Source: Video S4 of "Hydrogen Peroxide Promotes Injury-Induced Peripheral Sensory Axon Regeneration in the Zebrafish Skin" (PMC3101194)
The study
The authors injure the tail fin skin of living, anaesthetised zebrafish larvae, sever touch-sensing axons with a two-photon laser, and film the axons to ask how skin injury and axon behaviour are related.

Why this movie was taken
It combines both injuries, for comparison with uninjured fins, axotomy alone, amputation alone, and axotomy far from the wound. A GFP-labelled peripheral arbor of a Rohon-Beard sensory neuron lies in the caudal fin of a larva about 78 h post-fertilization. The opening frame overlays GFP (green) on transmitted light; the dashed line marks the amputation edge and the arrow the laser cut. Later frames show the axon in white on black; red lines, labelled "Trajectories", are traced paths of axon tips. Confocal projections, normally one stack every 30 min for 12 h; no clock or scale bar is seen in the supplied frames. The exact GFP transgene is not stated for this movie.

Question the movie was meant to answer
How do the branches of a sensory axon behave after it is severed near an amputation wound, and where do their tips go relative to the territory of the lost branch?

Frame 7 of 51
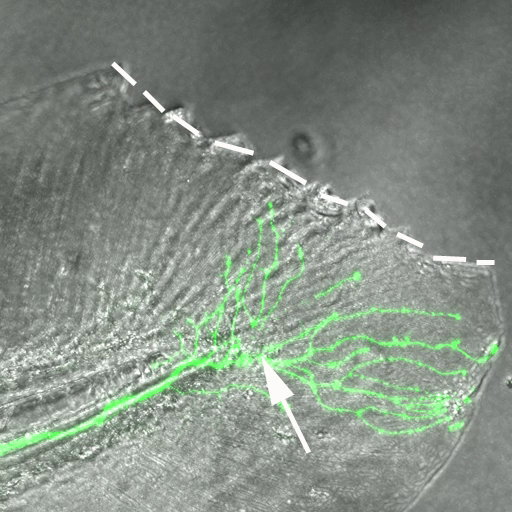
A Rohon-Beard neuron keeps its cell body in the spinal cord and sends a peripheral axon into the skin, where its branches end freely among epidermal cells and detect touch. Here the GFP-filled trunk runs along the tail axis toward two fans, one rising toward the amputation edge and the other spreading to the intact fin margin. The trunk supplies branches with proteins and organelles made in the cell body, so a cut at the arrow should isolate the marginal fan. The short wound-side branches that leave the trunk before the arrow should be spared, but the tallest ones converge on the cut itself and already show no clear link to the trunk.

The experiment asks whether spared branches or the cut stump grow beside wounded skin, and whether their tips enter the lost branches' territory. Wounded fin epidermis is known from other work to release hydrogen peroxide, which promotes sensory axon regeneration (PMC11361710), but GFP reports only axon shape.

The epidermis has been opened, and rounded, bunched cells line the amputation edge. The marginal fan still holds GFP in long, mostly continuous, beaded branches, so it has not yet fragmented. Severed axons usually persist for a while before Wallerian degeneration, and this image alone cannot confirm a complete cut. One short, bulb-tipped segment between the fans also appears detached, perhaps a damaged piece or a branch whose connection is too dim to see.

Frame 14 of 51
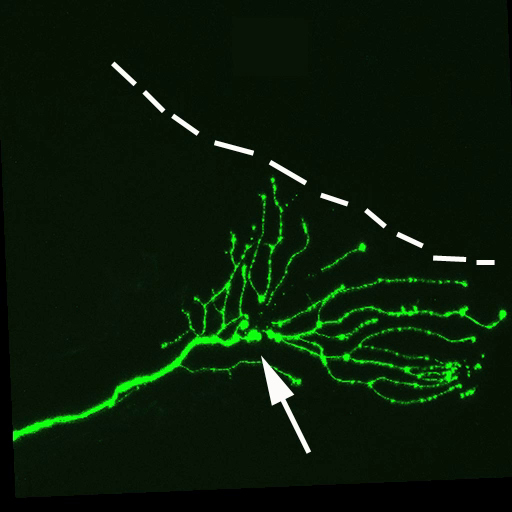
The marginal fan is clearly cut off from its cell body. A dark gap separates the thick proximal stump from the fan's base, and both cut ends are swollen, probably because the membrane has resealed and transported material has piled up there. The transmitted-light overlay partly hid these swellings, so they need not have formed during this interval.

The tallest, V-shaped group facing the wound ends in a bulb with no visible link to the trunk, so it too is probably severed. Its base and that of its neighbour point at the same gap, so the laser probably cut these branches along with the fan; an amputation would remove the skin beyond its edge rather than detach pieces that stay behind. The neuron has therefore lost territory on the wound side as well as at the fin margin. Several shorter branches and one running below the cut remain attached, and these and the stump are the candidates for regrowth.

The severed branches still hold GFP in beaded, mostly continuous processes, consistent with the lag before Wallerian degeneration. Scattered fragments at the fan's far ends, by the fin margin, could be early breakdown or simply dim, thin links.

No growth is evident: the whole arbor shifts together within a rotated image, so tips nearing the dashed line have not advanced.

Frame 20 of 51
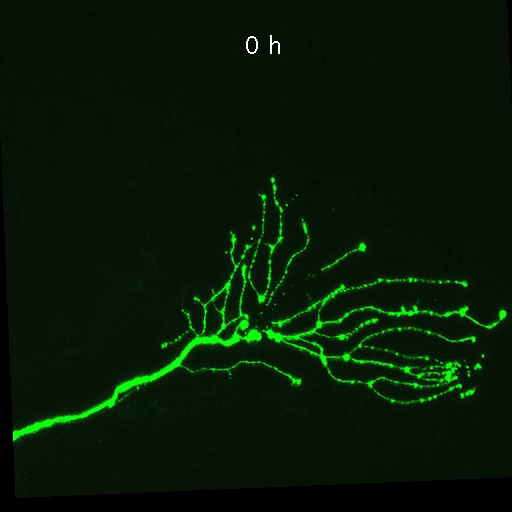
The neuron has not changed: this is the same image with the annotations removed, now labelled 0 h. All the cut ends, swellings and gaps described so far therefore belong to the starting state, soon after injury. The severed fan's mostly intact branches show only that it has not yet broken down, and say nothing about how long the lag before degeneration will last.

With the arrow gone, the branch below the cut can be followed without a break from the trunk to its bulb-tipped end. It therefore still appears to be supplied by the cell body, and its tip already lies beside the base of the severed fan. It would need to extend only a short way to enter the lost branch's territory, whereas the shorter attached branches on the wound side start farther back. Whether any of them, or the swollen stump, will grow cannot be judged from this baseline.

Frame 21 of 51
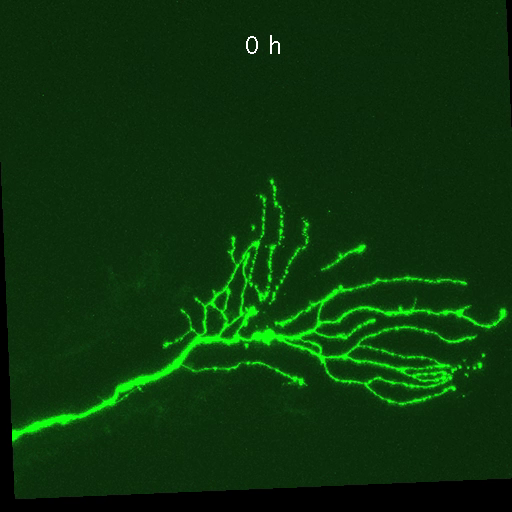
The tall, detached branches facing the wound are now degenerating: continuous processes in the previous frame have broken into rows of GFP-filled beads. This supports the earlier reading that they were severed, and it fits Wallerian fragmentation, in which the cytoskeleton is dismantled and the membrane breaks up. The clock still reads 0 h, so this took less than an hour if it shows whole hours.

Most of the marginal fan has not followed. Its branches look smoother and less beaded, perhaps recovering from acute injury swelling, though brighter imaging also fills in thin links. The exception is at its far ends by the fin margin, where a few round beads still stand apart with no link even in this brighter image, so those endings had broken off before the fan itself gave way. Degeneration therefore is not synchronous across the severed branches.

The trunk's stump has advanced across the gap, and its swelling now abuts the fan's cut end. Contact or overlap in projection does not prove fusion; the fan's later fate will be more telling. A neighbouring attached, bulb-tipped branch has also lengthened toward the wound side and its taller neighbour a little, while the branch below the cut has barely advanced, so early outgrowth has probably begun.

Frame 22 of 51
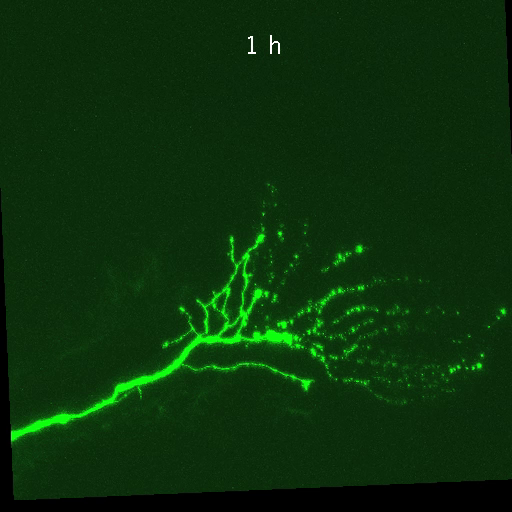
The marginal fan has now gone through Wallerian fragmentation, switching from smooth, continuous branches to rows of GFP beads within one imaging interval. Such a quick break-up after a lag fits the regulated self-destruction known in other severed axons, where NAD+ loss and Sarm1 activity precede calcium-driven cytoskeletal breakdown; GFP cannot show those steps here. The smoother look I read as possible recovery was only the latent phase, and the stump's contact did not rescue the fan. The isolated segment has beaded too, confirming that it was detached.

The older wound-facing fragments are sparser and dimmer, so debris is probably being cleared by phagocytes or epidermal cells, which are unlabelled.

Attached branches stay continuous. The bulb-tipped branch beside the stump has lengthened clearly toward the wound, its taller neighbour slightly. The stump's bright end reaches a little farther, though adjoining fan debris may contribute. The lower branch's tip has broadened like a growth cone but barely advanced, so the vacated territory remains almost unclaimed.

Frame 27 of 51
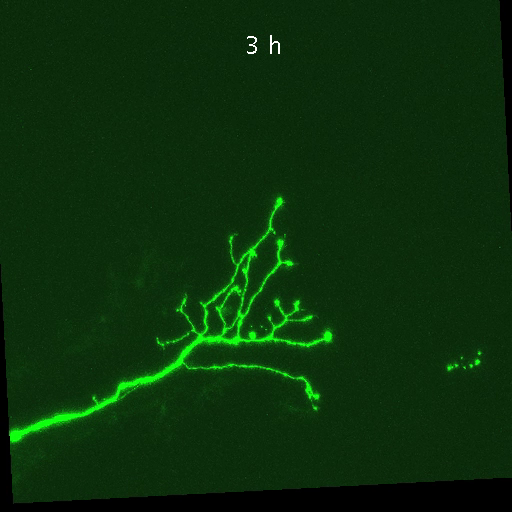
The neuron is regrowing from several attached points at once while the tissue clears its dead branches. The fan's GFP beads nearly all vanished within about an hour of fragmentation, which suggests engulfment; in larval zebrafish skin, epidermal keratinocytes are known to take up nearly all such debris (PMC10110399). One cluster near the fin margin stays. Its beads are the same ones that had already broken off before the rest of the fan fragmented, so their persistence may reflect a different origin or location, and not only slow digestion.

The stump's swollen end has thinned into a slender process that crossed into the base of the lost territory, then made no gain over the last hour and kept a rounded bulb, so the severing did not prevent regrowth. The new side branch arose behind that tip, on the freshly regrown stretch just past the old cut, and not on the original trunk; it grew from a bud toward the wound and split into several tips. The neighbouring bulb-tipped branch lengthened most and forked; the tallest extended quickly, then slowed. The lower branch instead turned away from the wound and split.

Growth so far therefore favours the wound side, where tips are re-entering skin left by the severed tall branches, but not exclusively. The outer fan territory remains empty of living axon.

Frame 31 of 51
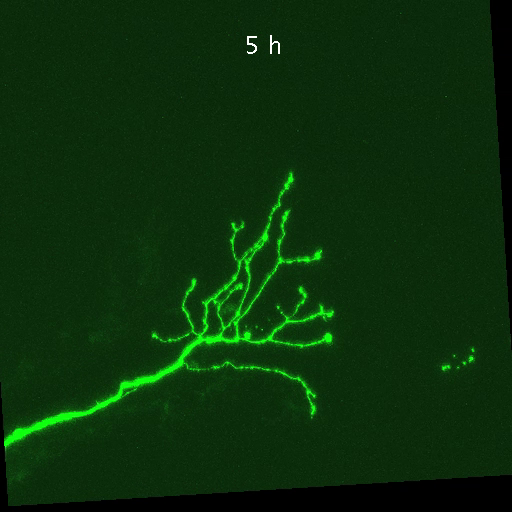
The neuron is now lengthening some branches while dropping or stalling others, so each tip seems to respond to its own local conditions. Over about two hours the tallest branch advances fairly steadily toward the amputation side, so the slowing I noted earlier was only a pause. Its forked neighbour extends one arm the same way and swings the other toward the fin margin, mostly in the second hour. The new side branch lengthens two arms, one also aimed marginward, while a third shrinks to a twig. This is probably exploratory growth, with microtubules and membrane delivered only to tips that persist.

The stump's bulb barely moves, like a stalled end, and the lower branch thins to a single tip with little gain. A branch also grows closely beside its taller sibling; larval skin sensory axons usually repel on contact, so they may lie at different depths.

Wound-side growth still dominates. Marginward arms approach the flank of the lost territory, but its outer part holds only lingering debris.

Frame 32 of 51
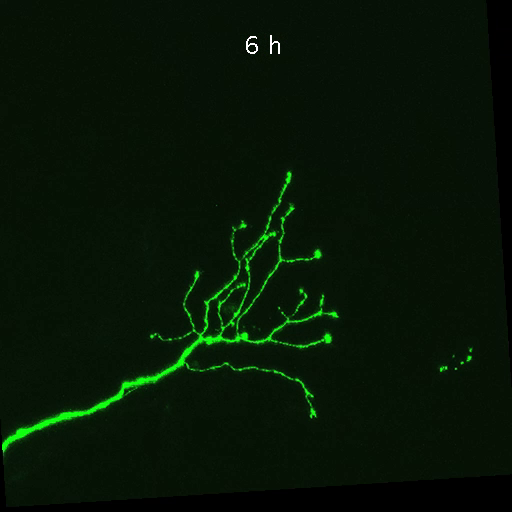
The neuron's regrowth has slowed to small, local moves, with most tips pausing while a few explore. The tallest branch, leader until now, makes no clear gain, and the stump and the marginward arm of its forked neighbour stay stalled behind rounded bulbs. A short branch near the trunk's bend creeps toward the wound, the fork's other arm bends slightly toward the fin margin, and the new side branch inches marginward while lengthening a side twig. One two-pronged tip has kept only one prong, probably selection among trial protrusions.

The branch pressed against its taller sibling now turns its tip away on the side it came from. This fits contact repulsion between sister branches, so the different depths I suggested are less necessary, though one turn is weak evidence.

The lost fan's outer territory still holds only the undigested bead cluster. Its emptiness after hours of clearance suggests that vacant skin alone does not quickly draw these tips in.

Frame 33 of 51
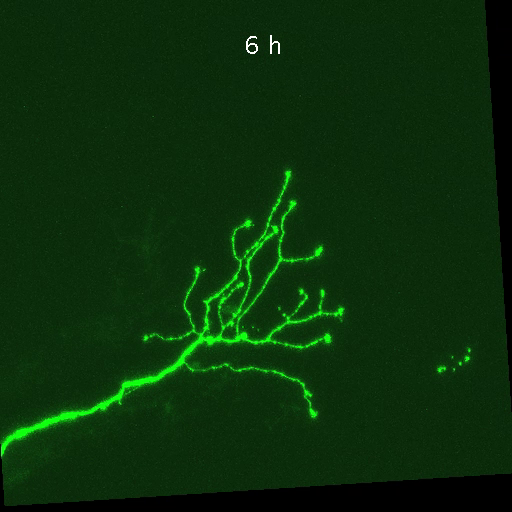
The neuron is still exploring slowly, adding little length at a few tips in different directions, while most of the arbor holds still. The leading arm of the new side branch inches marginward. The two short branches near the trunk's bend lengthen slightly, one toward the wound and the other back toward the body. The curled branch beside the tallest one extends its hooked tip, and the fork's wound-side arm gains a little. Growth is therefore spread around the arbor, without one shared direction.

The lower branch's frayed tip has rounded into a bulb without advancing, probably a growth cone that has drawn in its protrusions and paused. Stronger background signal makes tips look fuller, but would not by itself remove those prongs. The stump remains stalled, and the side branch's failed twig is reduced to separated beads.

The branch against its taller sibling neither retreats nor turns farther away, so the case for contact repulsion stays weak. The outer territory is still unclaimed, with its bead cluster undigested.

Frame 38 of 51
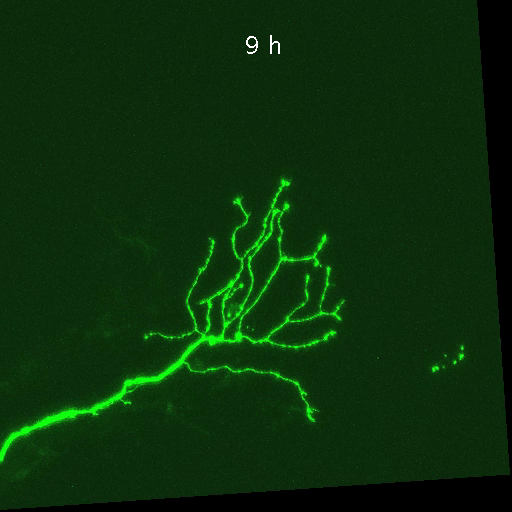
The neuron is reorienting its growing tips more than enlarging its territory, and over roughly two and a half hours several turn toward the wound. The curled branch reverses its hook, the fork's marginward arm bends woundward and then buds a new twig on its marginward side, and two twigs of the new side branch lengthen toward the wound. The short branch near the trunk's bend briefly carries two prongs, then keeps the one nearer the margin and extends it. This is probably cytoskeletal trial and error, with local cues stabilising some protrusions while others withdraw. A wound signal could bias the turning, but the tallest branch shortens slightly, so attraction is not uniform.

The neuron also gives up length locally: the outer half of a short branch inside the arbor breaks into a row of separate beads while its base and its neighbours stay continuous. This was not a laser-severed piece, so it is probably pruning of one ending.

The branch beside the tallest sibling straightens and grows along it, so my contact-repulsion reading is not supported; different depths again seem plausible.

The stump loses its bulb but gains little length, while the side branch's leading tip advances, pulls back and splits. The lower branch barely extends. The outer lost territory remains unclaimed.

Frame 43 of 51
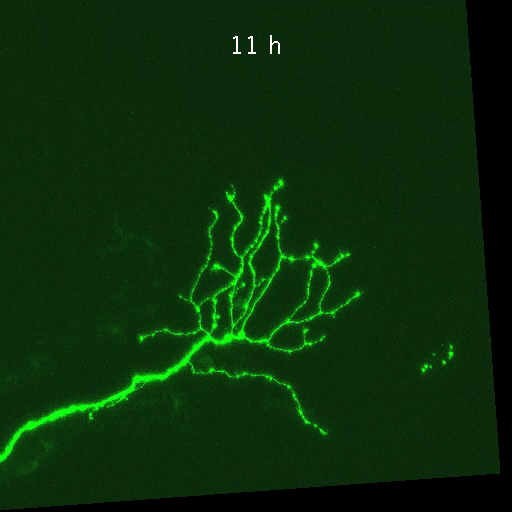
The neuron's regrowth is now filling in the territory it already holds, with only modest advance beyond it. Both wound-directed twigs of the new side branch grow up to the fork's marginward arm, closing loops in projection, and neither recoils; from that junction a tip then extends toward the fin margin. The leading tip also keeps one prong and grows marginward, so the woundward turning I described was only temporary for some tips.

A backward-pointing twig reaches the short branch near the trunk's bend and seems to continue past it, while the close sibling meets the tallest branch. Such overlaps suggest weak self-avoidance here, or branches at different depths.

The lower branch resumes growth toward the margin, and the short branch lengthens steadily toward the wound. The tallest branch gains nothing. The stump shortens slightly but sprouts a twig, perhaps shifting growth away from a stalled tip. Tissue shift partly narrows the gap to the bead cluster; the outer lost territory remains unclaimed.

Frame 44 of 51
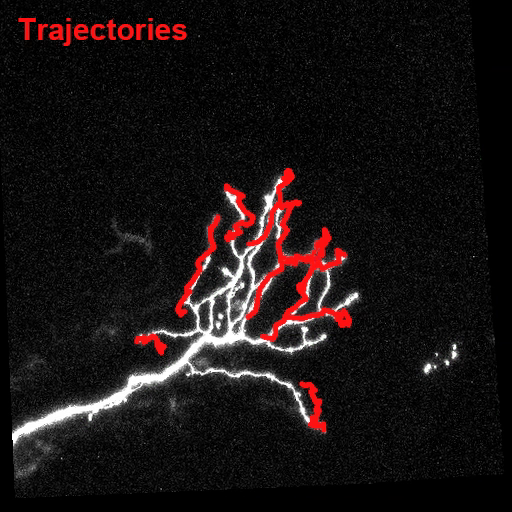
The neuron shows no clear new growth here. The traced tip paths instead sum up the hours of regrowth and support a bias toward the wound. The long routes climb that way: those of the short branch near the trunk's bend, the tall group and the fork. The fork's other arm and the new side branch swing toward the fin margin, the lower branch makes a shorter descent away from the wound, and the backward-pointing branch covers little ground.

Long, directed stretches fit sustained extension, while knots around the fork's marginward arm and the side branch's leading tip fit repeated probing and withdrawal. The stump's process is not traced, so the paths omit some growth, and some lie off the final branches, probably because the tissue drifted.

No path enters the outer part of the lost fan, yet several climb through wound-side skin whose own branches had been severed. Trigeminal sensory axons cut at this age in uninjured head skin are known to stall at, skirt or turn from their former territory (PMC2805760). The stalled stump and the lower branch's flanking course resemble that avoidance, while the wound-side regrowth does not. Inhibition in former territory, overridden near the wound by growth-promoting signals such as hydrogen peroxide, could explain the pattern, though one neuron cannot separate them.

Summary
A Rohon-Beard neuron senses touch through free skin endings supplied by its cell body, so severed branches die while attached ones can regrow. At the first 0 h frame, the marginal fan and the tall wound-facing branches were already cut off, probably all by the laser, because their bases converge on its gap. The wound-facing pieces beaded by about 0.5 h and most of the fan by about 1 h, fitting Wallerian degeneration after a lag. Most debris was gone about an hour later, probably engulfed by unlabelled keratinocytes (PMC10110399). One bead cluster near the fin margin, already separate at 0.5 h, persisted to the end.

Regrowth began by 0.5 h. The stump crossed into the base of the lost fan and stalled by about 2.5 h, while a new side branch sprouted from its regrown stretch. The tallest branch advanced until about 5.5 h. After that, growth was slow and local: tips paused, turned, forked and withdrew prongs, and one short inner branch lost its outer half. By about 11 h the neuron had mainly filled in held territory, and the traced paths favour the wound side.

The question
The neuron regrew after being severed beside the wound, from spared branches, the stump and a new side branch (frames 21, 27 and 31). Tips went mostly toward the amputation edge, including skin vacated by the severed wound-facing branches. In the lost marginal fan, the stump and side branch entered only the inner part. The lower branch turned along the flank, and no tip reached the outer part (frames 33, 43 and 44).

The movie answers clearly for this neuron, but only partly for cause. In the companion recording of axotomy without amputation, tips mostly hovered near their starting points and the lost territory stayed empty. With the cut far from the wound, most paths were also short. With amputation alone, axons grew into cleared skin near the wound. These comparisons favour a wound effect, but each is a single recording. In this movie alone, wound-promoted growth cannot be separated from inhibition in former territory, and the traced paths omit the stump.

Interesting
1. Regrowing branches reoccupied wound-side skin that had lost its own severed branches, yet left the outer fan empty (frames 21 and 31). Trigeminal axons cut at this age avoid former territory (PMC2805760), so the wound may override exclusion. The pattern is clear; the cause is uncertain, since the wound-side sites were also closer to growing tips. Cutting equally distant branches on both sides, with and without amputation or hydrogen peroxide blockade, would test this.

2. One bead cluster outlasted the other fan debris by roughly nine hours, and its beads had broken off before the fan fragmented (frames 21, 27 and 44). A similar bead group persists by the wound edge in the amputation-only recording. It may be uncleared axon, GFP held in slow phagosomes, or debris beyond the reach of living keratinocytes. Its persistence is certain, its location unknown. Labelled epidermal and phagosomal membranes would show where it lies.

3. Twigs met sister branches without recoiling, closing loops in projection (frame 43). Self-avoidance may weaken during regeneration, or the branches may lie at different depths. I am unsure. Three-dimensional, faster imaging of contacts in regenerating and developing arbors would decide.

